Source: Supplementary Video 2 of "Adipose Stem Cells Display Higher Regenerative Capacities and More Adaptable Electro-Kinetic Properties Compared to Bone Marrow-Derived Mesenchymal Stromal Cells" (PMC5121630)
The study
The authors compare the two cell types, from Sprague-Dawley rats, in regenerative assays and in their electro-kinetic behaviour on a microfluidic platform built on a printed circuit board.

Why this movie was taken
It is the BM-MSC recording of the travelling-wave test; a companion video shows ASCs. Cells in suspension (100 µl) were placed on an electrode array and sealed under a chamber. Four signals shifted by 90° drive the electrodes to make a travelling electric field (8 MHz; the matching figure gives a 10 V peak-to-peak square wave). Single microscope view, no fluorescent marker stated. The text gives electrodes 150 µm wide, 150 µm apart; which bands in the view are electrodes is not labelled. The printed scale bar reads 500 µm, which does not fit these dimensions well, so treat it with caution. No clock; frame interval and field switching times are not given, and many frames are repeats.

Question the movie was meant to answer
Do BM-MSCs move in the travelling field, and if so in which direction and how fast over time?

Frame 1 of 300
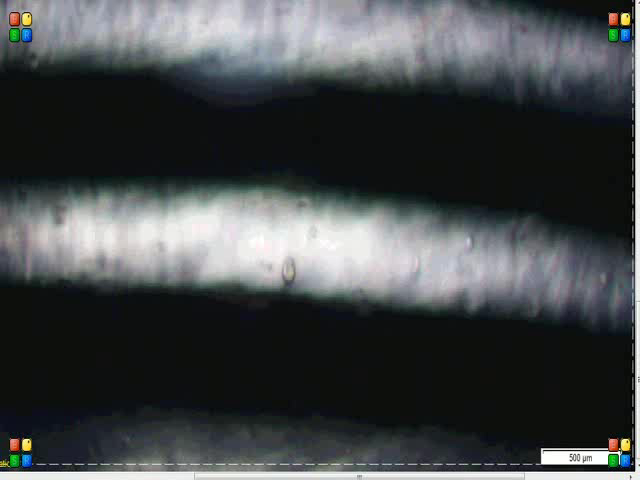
The system is a dilute suspension of rat BM-MSCs above an electrode array. Detached MSCs normally round up, and each one is a conductive, ion-rich cytoplasm wrapped in a thin insulating membrane. An electric field drives charge to the cell's boundaries and makes it a dipole. When the field travels, that dipole lags behind it, and the lag produces a force along the array, with or against the wave. At 8 MHz the field largely passes through the membrane capacitance, so the response should depend strongly on the cytoplasm and on the medium, with the membrane contributing less. The experiment asks whether this force is enough to carry BM-MSCs, against drag and any adhesion to the surface.

For now the cells are sparse and mostly separate. One sharply outlined oval body lies near the edge of the central bright band, with a few fainter ones scattered along it. If the band is about 150 µm wide, the oval is roughly 20 by 35 µm, plausible for an MSC or a touching pair; the printed scale bar would make it implausibly large. The bright bands are probably reflective metal, and cells over the dark bands could be present but unseen. One frame cannot show movement or whether the field is on, so this is the starting position.

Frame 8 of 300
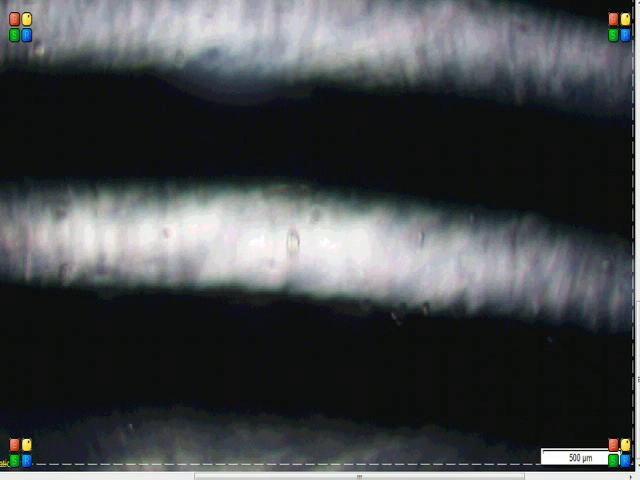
The clearly outlined suspended BM-MSCs are being carried together across the array, roughly perpendicular to the bands, the axis along which a travelling field should push them. The large oval body crosses from near one edge of the central band to its middle, about 45 µm if the band is 150 µm wide. Smaller bodies along the same band shift the same way by roughly 20 to 40 µm, and new ones emerge from the dark gap behind them, so cells do occupy the dark bands. The surface texture stays put, which rules out stage drift.

The oval keeps its outline and orientation, so this is passive transport, not crawling. Travelling-wave force is the leading candidate: it grows with cell volume and fades with height above the electrodes, which could explain the unequal distances. Bulk flow, from loading or driven by the field, would also carry cells one way and faster at some heights, so it remains possible. The stepwise advance reflects repeated frames, not pausing cells.

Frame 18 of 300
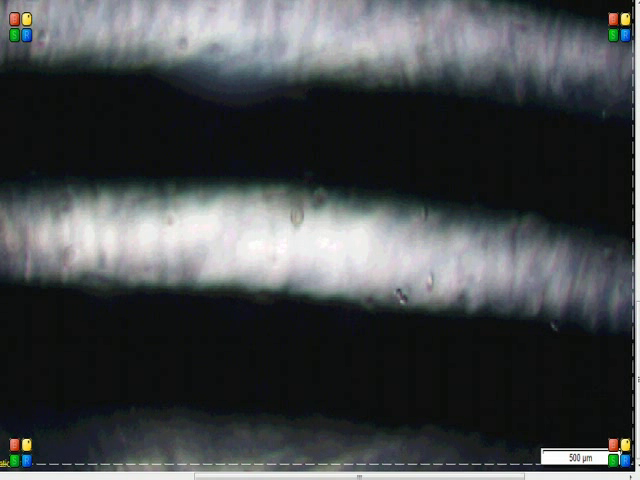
Most visible BM-MSCs keep travelling the same way across the array, passing from band to gap without being held, but not every body goes with them. A touching pair and a single cell leave the dark gap and cross onto the central band without visibly stopping, while a faint body slips off its far side. Against this stream, two faint, defocused bodies on the same band drift about 10–15 µm the other way. Their blur puts them at another height, so the first hint is of fluid circulating in the sealed chamber, forward at one level and backward at another.

Taking the band as 150 µm, the large oval covers about 40 µm, while the fainter body just ahead advances about 25 µm, so the oval is closing on it. Such close neighbours should meet nearly the same field and flow in the plane, so they probably differ in height, size or polarizability.

The oval, unchanged before, now looks shorter and rounder, probably because an elongated cell or doublet is tipping. Field torque or shear could turn it, though a focus change could contribute.

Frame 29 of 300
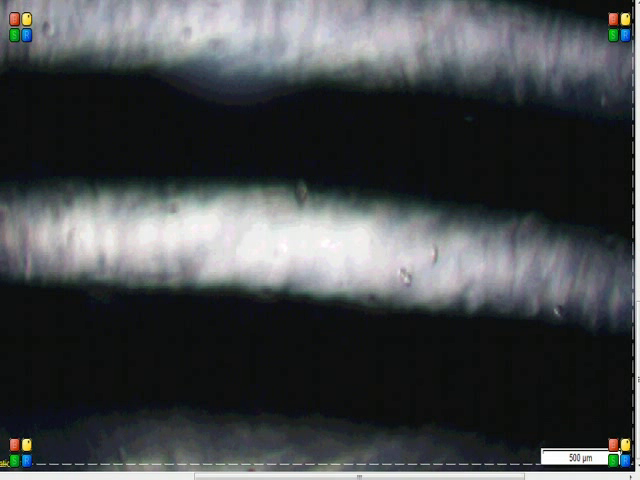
The forward stream of BM-MSCs continues at roughly its earlier pace, as expected when a steady push is balanced by viscous drag. Taking the band as 150 µm, the large oval covers about 40 µm and reaches the far edge, where it is now entering the dark gap. The faint body ahead of it has already faded into that gap, so whether the oval catches it cannot be followed. One faint, blurred body on the central band still drifts about 10 µm the opposite way, and on the next band a broad, blurred body is losing forward speed, so the transport is not uniform in direction or pace.

Speeds also differ between clear neighbours: the slender single body moves about 40 µm while the touching pair beside it moves about 30 µm, widening their separation. Travelling-wave speed should rise with size, so the smaller body leading means size alone cannot set the ranking. Height above the array or polarizability probably matters more, and sheared flow would also fit.

The oval again looks narrow, with its long axis near the direction of travel, and the pair's outline changes too. This favours tumbling or tipping, though defocus may contribute.

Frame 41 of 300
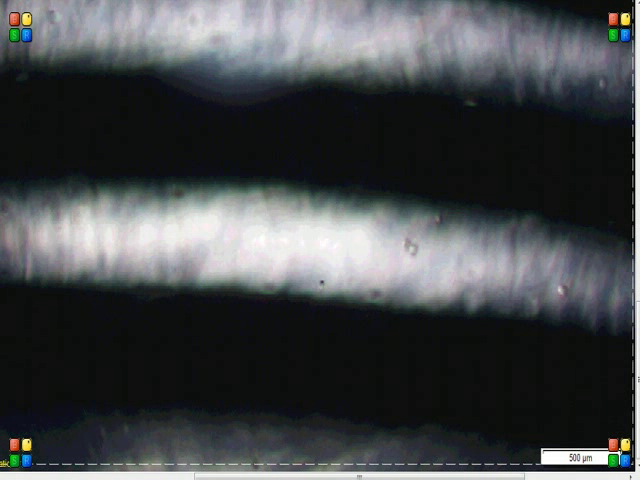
The forward stream of BM-MSCs has not stalled, as both a fresh arrival and a departure show, but a few blurred bodies run against it. The large oval has passed into the dark gap and is lost to view. Taking the band as 150 µm, the slender body advances about 45–50 µm, the touching pair about 40 µm and the single cell nearer the band's trailing edge about 30 µm. The pair stays together, so the transport is not visibly pulling its cells apart. Meanwhile a faint body on the central band and another on the next band shift about 8–15 µm backward. A force that merely fades with height could slow a cell but not reverse it, so these bodies point to a return flow or to a force of opposite sign.

A small, compact body, perhaps 10 µm across, emerges from the gap behind and then roughly keeps pace with the pair. Travelling-wave speed should scale with about the square of radius, so at equal height and polarizability it should lag well behind. Either it lies closer to the electrodes, or shared fluid flow contributes substantially; it could also be a small cell or a fragment.

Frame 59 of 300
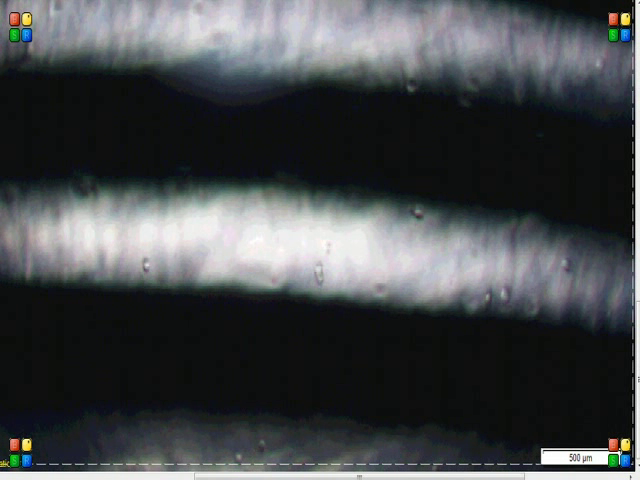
The forward stream of BM-MSCs continues, and a new group, some three or four bodies, emerges from the gap behind onto the central band. Taking the band as 150 µm, the touching pair advances about 50 µm and nears the far edge, still together. The small body again keeps pace, while the slender body disappears into the gap ahead. Other bodies appear at the near edge of the next band, so cells probably cross gaps, although none can be followed all the way.

A newly arrived elongated body moves fastest, covering about 40 µm while the small body just ahead covers about 30 µm. This fits a force rising with size, but height could also explain it.

The blurred bodies behave differently. One near the trailing edge advances only about 8 µm, a broad one on the next band has almost stopped, and two others, one on each band, drift about 10 µm backward. Speed and direction thus appear to vary with depth. Sheared, recirculating fluid would give such layering, with or without a field force added on the cells in the fast layer.

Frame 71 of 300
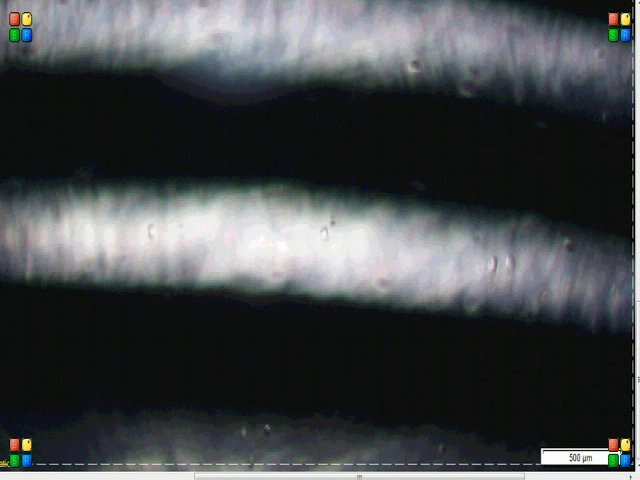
Clear BM-MSCs are still carried forward, while at least one blurred body has stopped and another keeps drifting backward. The touching pair has now slipped off the far edge into the gap, covering about 36 µm (taking the band as 150 µm), close to its earlier pace per frame. On the next band, a broad, blurred body that had been slowing makes no net progress, although nothing visible holds it.

The spread in speed widens. The elongated body covers about 55 µm and nearly catches the small body ahead, which covers about 35 µm. Two neighbours farther along the band advance about 45 µm almost abreast, while two blurred bodies near the trailing edge creep only about 5 µm. Slow, stopped and backward bodies share the blur, so they probably lie at a different height, near the level where forward motion turns into return motion. Adhesion could stop a cell but would not send others backward.

Several of the fastest bodies look stretched along their path, so exposure smear may explain some elongation that earlier notes attributed to tumbling.

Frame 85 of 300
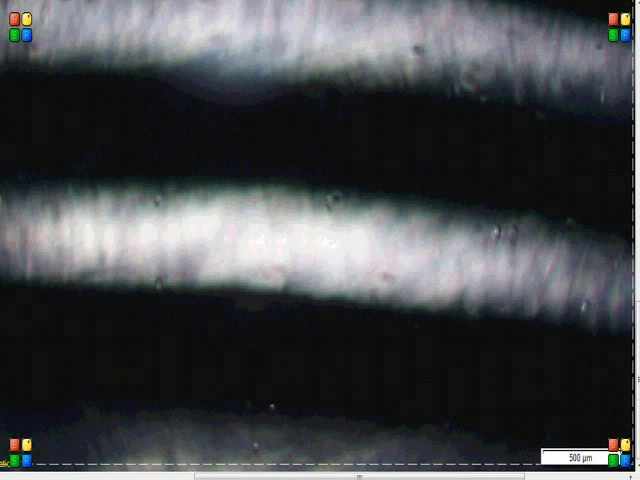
Clear BM-MSCs are still carried in the original direction, and fresh bodies enter the central band from behind, so the supply continues. The elongated body has closed on the small one until the two nearly touch or overlap. Taking the band as 150 µm, it covers about 43 µm and the small body about 34 µm. Last interval the elongated body outran the two abreast neighbours farther along; now it only matches their roughly 45 µm.

That relative slowing could reflect fluid coupling between close bodies, a change in height, or the band's edge. Polarized cells can attract in a field, but overtaking alone explains this approach, and overlap at different heights would look the same.

The abreast neighbours keep their spacing, as expected for similar cells at similar height. A blurred body near the trailing edge creeps only about 10 µm, and a body on the next band advances about 22 µm. Also on the next band, the stopped body stays almost in place and two other faint bodies drift slightly backward. The range now runs from fast forward through rest to slow return, which circulating flow explains more simply than differences in cell polarizability alone.

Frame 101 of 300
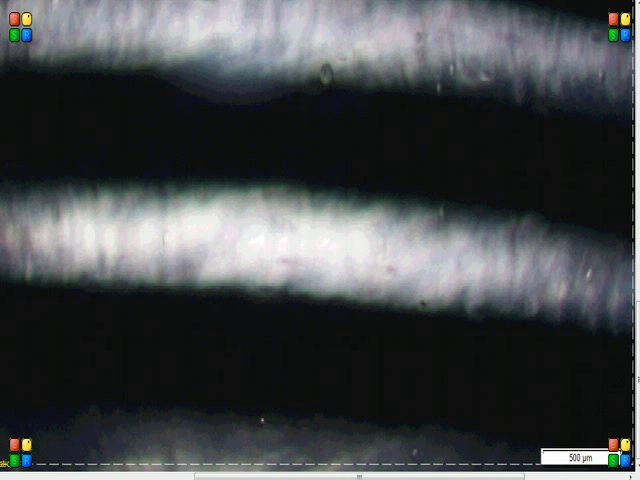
Clear BM-MSCs keep moving in the same direction, and cells are now reaching the next band. A sharply outlined oval of about 20 by 28 µm (taking the band as 150 µm) emerges from the gap ahead. Its size, and the time needed to cross a gap of similar width, suggest it could be the large oval lost earlier, but its path in the dark was not visible. At least one more cell appears beside it, so the gap is not trapping every cell.

The elongated body and its small neighbour leave the central band still close together, too faint now to tell whether they attached or merely overlapped. The abreast neighbours also disappear into the gap, leaving fewer distinct cells on the central band, though one dark body appears at its trailing edge. Lone cells on different bands cover about 35–47 µm, while a blurred body creeps about 12 µm.

On the next band, the broad, blurred body that had come forward and stopped now retreats about 8 µm. One body has thus reversed in view. Its blur deepened as it slowed, so it probably moved to another height, into fluid flowing the opposite way; a change in the cell's own polarizability is less likely.

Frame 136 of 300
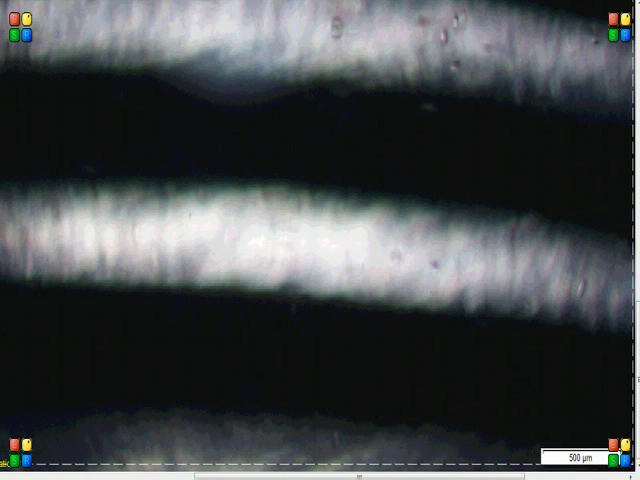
BM-MSC transport now splits clearly: some cells slow, some stay fast, and several blurred bodies go backward. Taking the band as 150 µm, the large oval covers about 65 µm on the next band, two smaller bodies near it about 65–75 µm, and the dark body on the central band about 57 µm, or roughly 1.6–2.2 µm per frame. Yet farther along the central band one cell makes about 3 per frame and a later one about 4, so the push there has not weakened.

On the same central band, a blurred body near the trailing edge moves about 35 µm backward, at about 1.3 per frame, and two on the next band retreat about 12–20 µm. These opposite motions on both bands rule out a simple dying-away of the drive. They fit fluid circulating in the sealed chamber. In other devices, electric heating of conductive media sets up vortices above electrodes (PMC6413218); whether that happens here is a guess, and loading or thermal currents could also circulate.

A faint flattened body, now visible inside the gap, moves about 1.3 µm per frame toward the next band, and a blurred body on the central band only about 0.6.

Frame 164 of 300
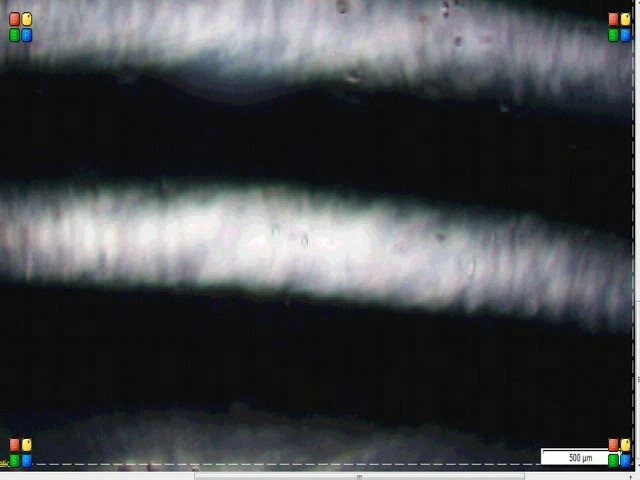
Newly arriving BM-MSCs move at nearly the original pace while cells farther along stay slow. Taking the band as 150 µm, one cell comes out of the gap behind the central band at about 3.4 µm per frame. Two later arrivals cover about 4 to 4.5, one drawing ahead of the first cell after starting level with it. Meanwhile the dark body on the same band holds about 1.4. On the next band, the large oval and its neighbours fall to about 1.1–1.4.

One central band therefore carries fast and slow cells together, and farther along it a blurred body drifts about 17 µm backward. The fast arrivals look sharp-edged, the slow dark body blurred and the retreating body fainter still, so depth probably orders their speeds; focus does not show which lie nearer the electrodes.

Several bodies lie along the next band's near edge. One moves onto it and the flattened body still creeps forward at about 0.8. Another body on that band has slowed almost to rest away from any edge, so slowing alone is not evidence of trapping there.

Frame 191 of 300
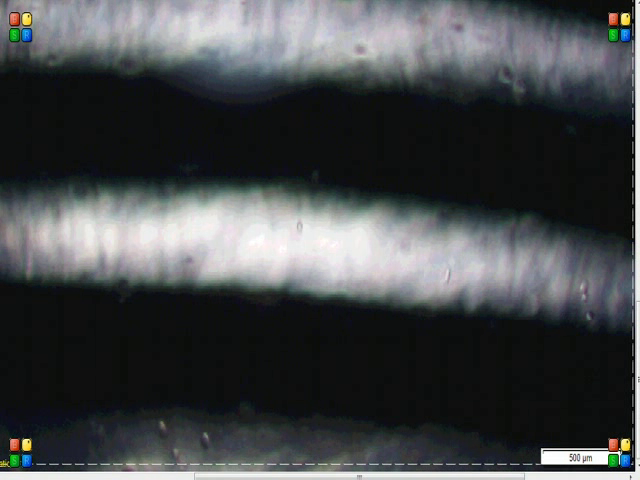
The fast stream of BM-MSCs across the central band holds its pace, so the driving push there has not decayed. Taking the band as 150 µm, two neighbours cross its far edge together at about 3.4 µm per frame. Another cell crosses more than half the band at about 4, and more arrivals emerge behind them at similar speeds. The blurred dark body beside this traffic still makes only about 1.2.

Cells on the next band cover just 0.8–1.8 µm per frame, and the flattened body about 0.5, close to stopping at the band's near edge. Slow and fast transport therefore coexist in time, which argues against a simple chamber-wide fade.

Two sharp-edged bodies on the band behind move at only about 2, so sharp focus does not guarantee the top speed. The trend still holds at the other extreme: two blurred bodies on the central band move about 11–14 µm backward, and none of the sharp ones does. A layered, recirculating flow predicts this. A travelling-wave force may still add to the forward motion, but on its own it would not be expected to carry the same cell type both ways.

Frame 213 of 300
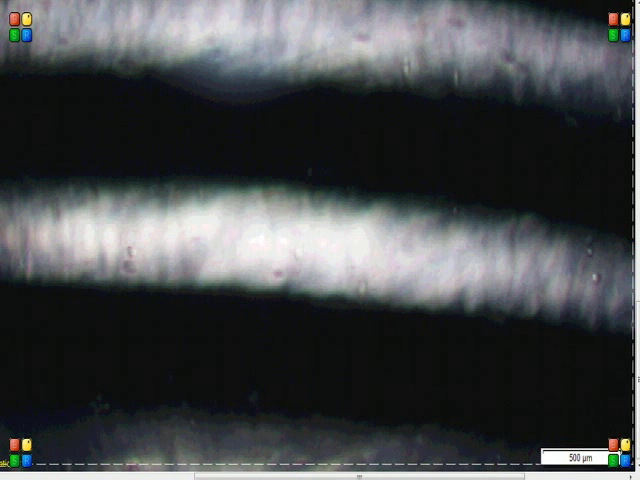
The fast BM-MSCs are still carried in the original direction and now pass slow ones on nearly the same path. Taking the band as 150 µm, a sharp oval enters the central band just behind a slow dark body, passes beside it and leads by about 30 µm within 11 frames, at roughly 5 versus 1.3 µm per frame. On another part of this band, a small sharp body separates ahead of a slow, broader one, by overtaking or a pair coming apart. Position along the array therefore cannot explain the whole spread; height above it or polarizability probably does.

Two sharp, elongated bodies now appear on the next band among residents creeping at about 0.3–0.8, so that band is not simply a slow zone. They may be earlier fast cells that crossed the gap unseen.

Two cells on the central band keep about 3.5–4, two near its edge about 2.5. In contrast, a blurred body on this band retreats about 14 µm, one on the next band that had slowed to rest slips back, and the flattened body at that band's edge no longer advances. Depth-dependent flow that changes direction explains fast, stopped and backward bodies together.

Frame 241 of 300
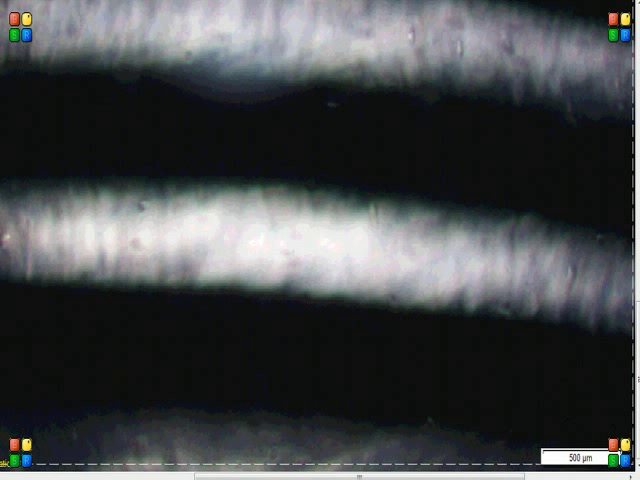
The BM-MSC forward stream persists, but blurred bodies keep turning back. Taking the band as 150 µm, one that had crept forward along the central band since early in the recording, then come to rest, now retreats about 13 µm, and another there retreats about 16 µm, both near 0.5–0.6 µm per frame. The sharp oval that overtook a slow body appears to cross the rest of the band at about 4 and leave it, though its contrast is poor over the brightest part. The small sharp body that separated from its slow companion makes about 2.4, and that broader companion about 1.2, so this pair keeps drawing apart.

Others still cross this band at 3.4–4. The two sharp bodies on the next band make only 1.6–1.8, though they outpace a resident at about 0.6. Both band and height therefore probably matter. An elongated body nearing that band inside the gap shows transport continues there.

Several bodies also drift slightly sideways, including where the band runs nearly straight across. Travelling-wave force should act mainly across the electrodes, so some bulk flow probably contributes, although the curved bands make this weak evidence.

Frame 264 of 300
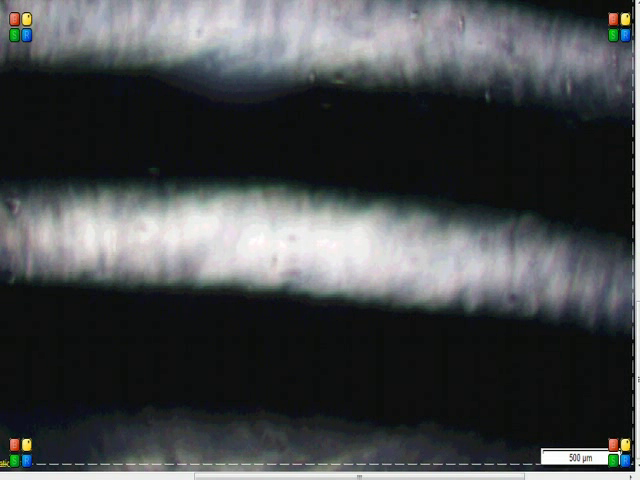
The forward-moving BM-MSCs keep crossing, and the small sharp body that separated from its slow companion has left the central band for the gap without being held. Taking the band as 150 µm, it averages about 2.5 µm per frame, the same as before. Its broader, blurred companion creeps at about 1, while new arrivals make about 3 and nearly 5. Elsewhere on this band a larger, more blurred body moves about 24 µm backward, near 1 per frame, and the flattened body at the next band's edge has slipped back into the gap it came from.

Sideways motion follows the same order. Forward-moving cells on this part of the band drift sideways at roughly 0.6–1 µm per frame, whereas the backward body drifts the opposite way. Both components change sign together, as expected if cells at different depths ride one sheared, circulating flow. An individual forward push would have to be added to this and cannot be separated from it.

The elongated body in the gap ahead reaches the next band at about 1.5, with others close by, so cells keep crossing gaps.

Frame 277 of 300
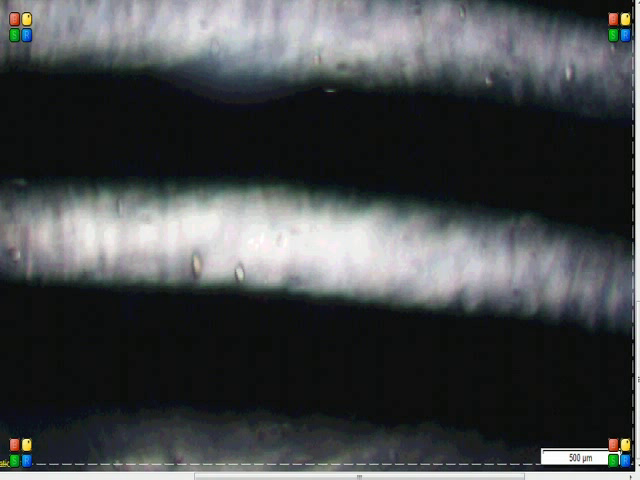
The BM-MSC stream is still being resupplied: two sharp-edged, elongated cells come out of the gap behind the central band and move forward onto it side by side. Taking the band as 150 µm, they make roughly 3–4 µm per frame, little below the earlier fast arrivals, and keep their spacing, so they probably share similar height and polarizability. Both lie with their long axes near the direction of travel, which field alignment, shear or exposure smear could each explain.

Other traceable bodies on the central band make about 2.5–3, while those reaching or crossing the next band mostly make 1.2–1.9. The small sharp body that left the central band continues into the gap at about 2, then fades from view. Two blurred bodies on the central band still retreat, the larger by about 9 µm, so the return movement persists beneath or above the new arrivals.

Forward-moving central-band cells drift sideways about 0.5–0.8, but two clear bodies farther along the next band hardly do. Any background circulation must therefore vary from place to place, and the field's own share of the forward motion remains unknown.

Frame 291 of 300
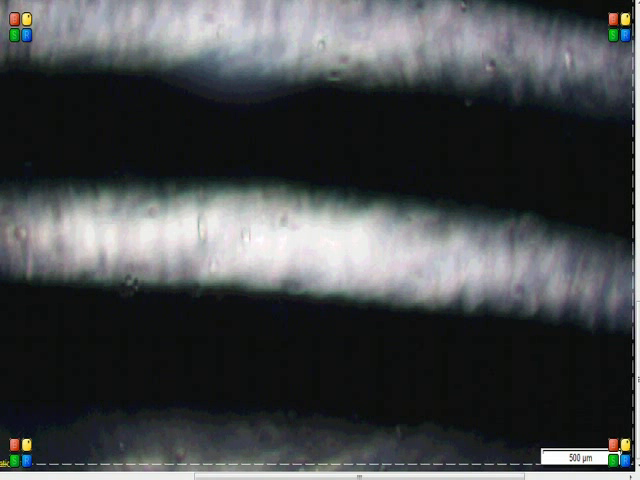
The forward BM-MSC stream persists to this late point, with no visible loss of push. Taking the band as 150 µm, the side-by-side cells advance about 55 µm each, near 3.9 µm per frame, keeping their spacing and crossing past mid-band. Both grow fainter and thinner in outline, which could be tipping or a change in height, though the brighter background could mimic it. Blurred bodies on the same band still drift backward, at about 0.8 per frame.

A compact cluster of several small bodies emerges from the gap behind, a small single body just ahead of it. Over the short stretch visible, the cluster makes roughly 3 per frame and the single body slightly more. Travelling-wave force should favour larger objects, so their near-equal pace leans toward shared flow, unless height or a loose, weakly polarized cluster offsets size.

Cells on the next band still make only 0.6–1.5. The slender body at its near edge moves onto it at about 1.3 and another emerges from the gap, so cells keep crossing. Sharp cells go forward and some blurred ones return; the cause is not shown.

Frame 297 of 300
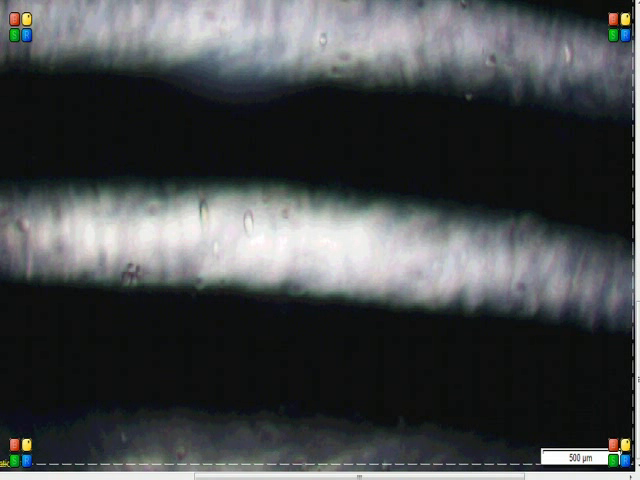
Clear BM-MSCs keep moving forward almost to the end of the recording, each at its own speed. Taking the band as 150 µm, the side-by-side cells advance about 22–24 µm, near 3.8 µm per frame, and keep their spacing as they approach the far edge. Their outlines are crisp again past the brightest part of the band, so last note's fading was probably lost contrast more than tipping.

The small single body covers about 25 µm, while the cluster, now fully on the band and still together, covers only about 15. Their near-equal pace was a short-stretch impression, so it no longer supports shared flow. A larger object lagging is not what size-scaled travelling-wave force alone predicts either; height, extra drag or weak polarization in the cluster could explain it.

Cells on the next band still make about 1.2–1.5 per frame, and the most blurred bodies on the central band end well behind where they were earlier. The movie shows sustained forward transport of sharp cells with a slow return of blurred ones, which suggests circulating fluid, but without visible field switching it cannot assign the cause or the field's share.

